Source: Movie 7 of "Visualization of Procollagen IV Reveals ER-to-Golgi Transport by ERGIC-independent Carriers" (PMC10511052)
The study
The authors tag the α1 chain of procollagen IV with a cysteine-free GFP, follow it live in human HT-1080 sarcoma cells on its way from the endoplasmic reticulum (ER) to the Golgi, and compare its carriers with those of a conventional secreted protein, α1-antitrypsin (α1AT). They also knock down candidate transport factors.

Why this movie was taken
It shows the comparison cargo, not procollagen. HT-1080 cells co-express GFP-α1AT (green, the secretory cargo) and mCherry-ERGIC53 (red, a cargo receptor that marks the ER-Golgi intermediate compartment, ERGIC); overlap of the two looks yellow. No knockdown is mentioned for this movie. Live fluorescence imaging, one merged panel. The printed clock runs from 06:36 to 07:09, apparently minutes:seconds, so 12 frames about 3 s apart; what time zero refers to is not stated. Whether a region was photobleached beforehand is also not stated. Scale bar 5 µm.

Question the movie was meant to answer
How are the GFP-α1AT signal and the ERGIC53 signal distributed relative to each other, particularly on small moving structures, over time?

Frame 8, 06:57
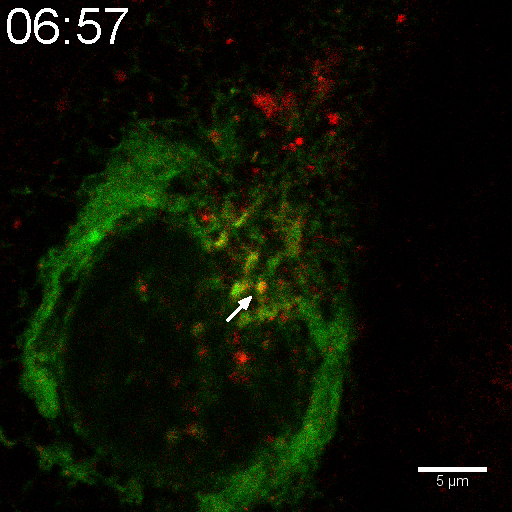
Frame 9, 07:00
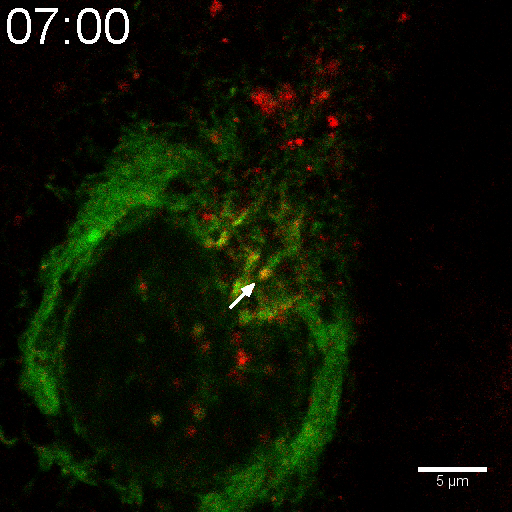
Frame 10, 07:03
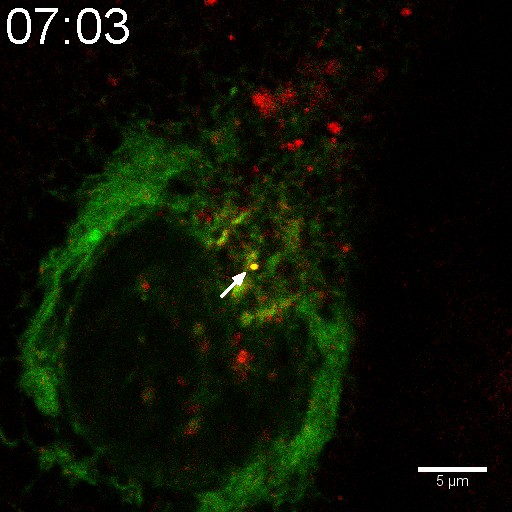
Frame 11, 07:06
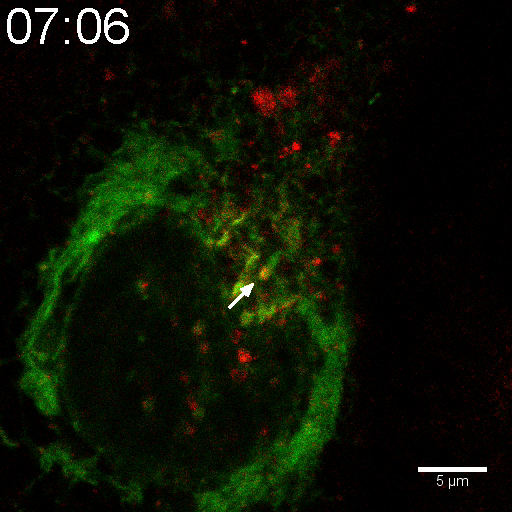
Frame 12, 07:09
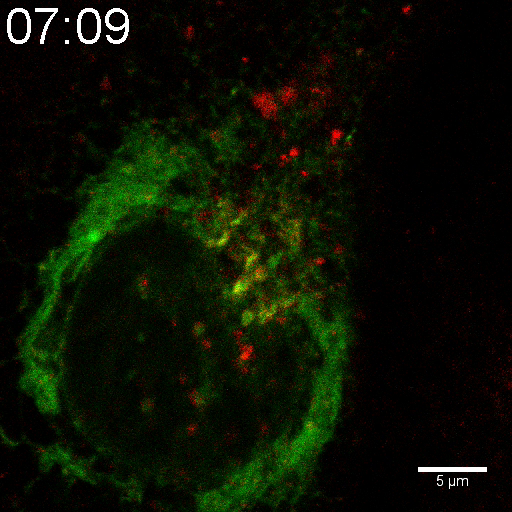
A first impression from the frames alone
The to-and-fro carrier may be two objects: a resident mixed ERGIC element and a separate bright carrier. Seen: the broad, dimmer patch with α1AT and ERGIC53 lies at almost the same place at 07:00 and 07:06, and close to it at 07:09. At 07:03 the arrowed object is instead compact, saturated and about 0.9 µm away beside the neighbouring ribbon. My notes read this as one carrier leaving and returning. Inference: a resident patch that stays at the ribbon end, plus a bright carrier seen only when in the focal plane, explains the repeated position and the two appearances equally well. In that case the carrier's end was not followed, and the apparent sampling of ribbons could be a tracking error. Against this, no clear patch had been seen at that spot before 07:00.

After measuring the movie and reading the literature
The to-and-fro carrier is probably one object
The spot suspected of holding a second, stationary structure is empty before the carrier arrives and in the one frame when the carrier is elsewhere, so in this single event the film fits one carrier stepping away and coming back.

The question was whether the α1AT/ERGIC53 carrier that leaves the end of a Golgi ribbon at 07:03 and is back at 07:06 is really two structures: an ERGIC element parked there and a separate carrier nearby. What could not be tested is depth: the film is one confocal plane every 3 s with a saturated display, and this is one event in one cell.

The reader's observation is right. A dimmer mixed spot sits at the same point, to half a pixel, at 07:00 and 07:06; at 07:03 the arrowed spot is compact, saturated and 0.93 µm away.

A parked element should still be there at 07:03. It is not: red at the site is 146, 30, 143 in the three frames, and 30 equals the surround; green is 118, 55, 120. The site was also empty in all eight frames before 07:00. The arrow does not cover it, and the same disc on a lasting ribbon end reads 104-135 in all twelve frames. Both conditions the reader named as refuting are met. Two structures together should also raise the total signal at 07:03, but the red above baseline in a box covering every site falls, 22,094 to 16,838, then 20,054. One bright mixed spot is found in eight of eight frames from 06:45 to 07:06, never two. Drift and repeated frames are excluded.

The simplest account is one carrier moving between neighbouring ribbons and in depth, about 90% likely. The change in sharpness as focus is inference. Against strict identity, box red is about 20% lower at 07:03, while the local green sum is higher; clipping may explain it. Two objects swapping through the focal plane remain possible, about 8%.

Some of the reader's caution stands. The spot is still visible at 07:09, so its fate was not followed, and the 06:42 to 06:45 link is insecure. Nothing here shows docking, fusion or what drives the movement.

Similar steps occur in the α1AT-only Movie 2: 27 candidates against 8.4 by chance, though only 3 of 6 inspected look genuine. Movie 8 gave one and Movie 9 none.

The paper prints these frames with split channels and arrows on a single vesicle (Suppl. Fig. 7) and uses them for co-localisation. Bidirectional movement of ER-to-Golgi carriers is known (PMC4021352). The proposed tracking error is not supported, and what remains is ordinary.

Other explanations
1. Patch resident in the plane plus a separate carrier (the finding): about 1%. Predicts about 145 at the site at 07:03; it reads 30, equal to surround. Predicts a raised total; it falls. Also absent in frames 1-8.
2. Two mobile objects, or a patch that leaves focus for just that frame: about 8%. Not excludable in one plane at 3 s. Needs coincident exchange and return within 0.5 px; the imperfect conservation keeps it open.
3. Field-wide focus jump at 07:03: about 1% or less. The left ribbon end stays at red 104, green 153 (part-masked) and other ribbons remain visible.
4. Misordered or repeated frame, or drift: below 1%.

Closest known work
Nearest opened: PMC4021352 (opened in part). ER-to-Golgi tsO45-G carriers; abstract states motors drive bidirectional motility; speeds 0.2-3.1 µm/s. Same: moving ER-to-Golgi carriers; our lower limit, 0.31 µm/s, fits. Differs: viral cargo, TIRF, no return to one ribbon end in the part read. Left as new: nothing beyond one anecdotal return.
PMC10511052 (source, opened in part): same frames, treated as one arrowed vesicle.
PMC11930776 (opened in part): procollagen X and α1AT vesicles with ERGIC markers; no to-and-fro question in the passages read.
PMC10950332 (not opened, abstract only): yeast ERGIC puncta approach and contact ER exit sites; different organism and membrane.
PMC3397496, PMC8999060 (not opened, abstracts only): kiss-and-run within the Golgi; not a test of this movie.

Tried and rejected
An earlier box sum was dropped because its edge cut through the 07:03 spot and it was not arrow-masked; a check replaces it. Local Golgi registration was fooled by printed arrows. Half-maximum area did not separate compact from broad cleanly in red. Gaussian volumes with saturated pixels omitted were not used for conservation: red 20,775 / 12,864 / 25,551 and green 17,285 / 8,409 / 15,309 at 07:00 / 07:03 / 07:06, i.e. lower at 07:03, against strict conservation; with the core removed they are poorly constrained. 
Other out-and-back candidates in this cell: 5 of 8 vanishings, including this event (null 0.5), several only 5 px and possibly jitter. 3 of 6 Movie 2 candidates inspected look false.
06:42 to 06:45 is an insecure link: 20 px with red 7,197 to 14,911. At 07:09 the spot itself has about half its red (7,726) while the box excess is not reduced (22,389), so whether it dimmed, spread or defocused is unresolved.

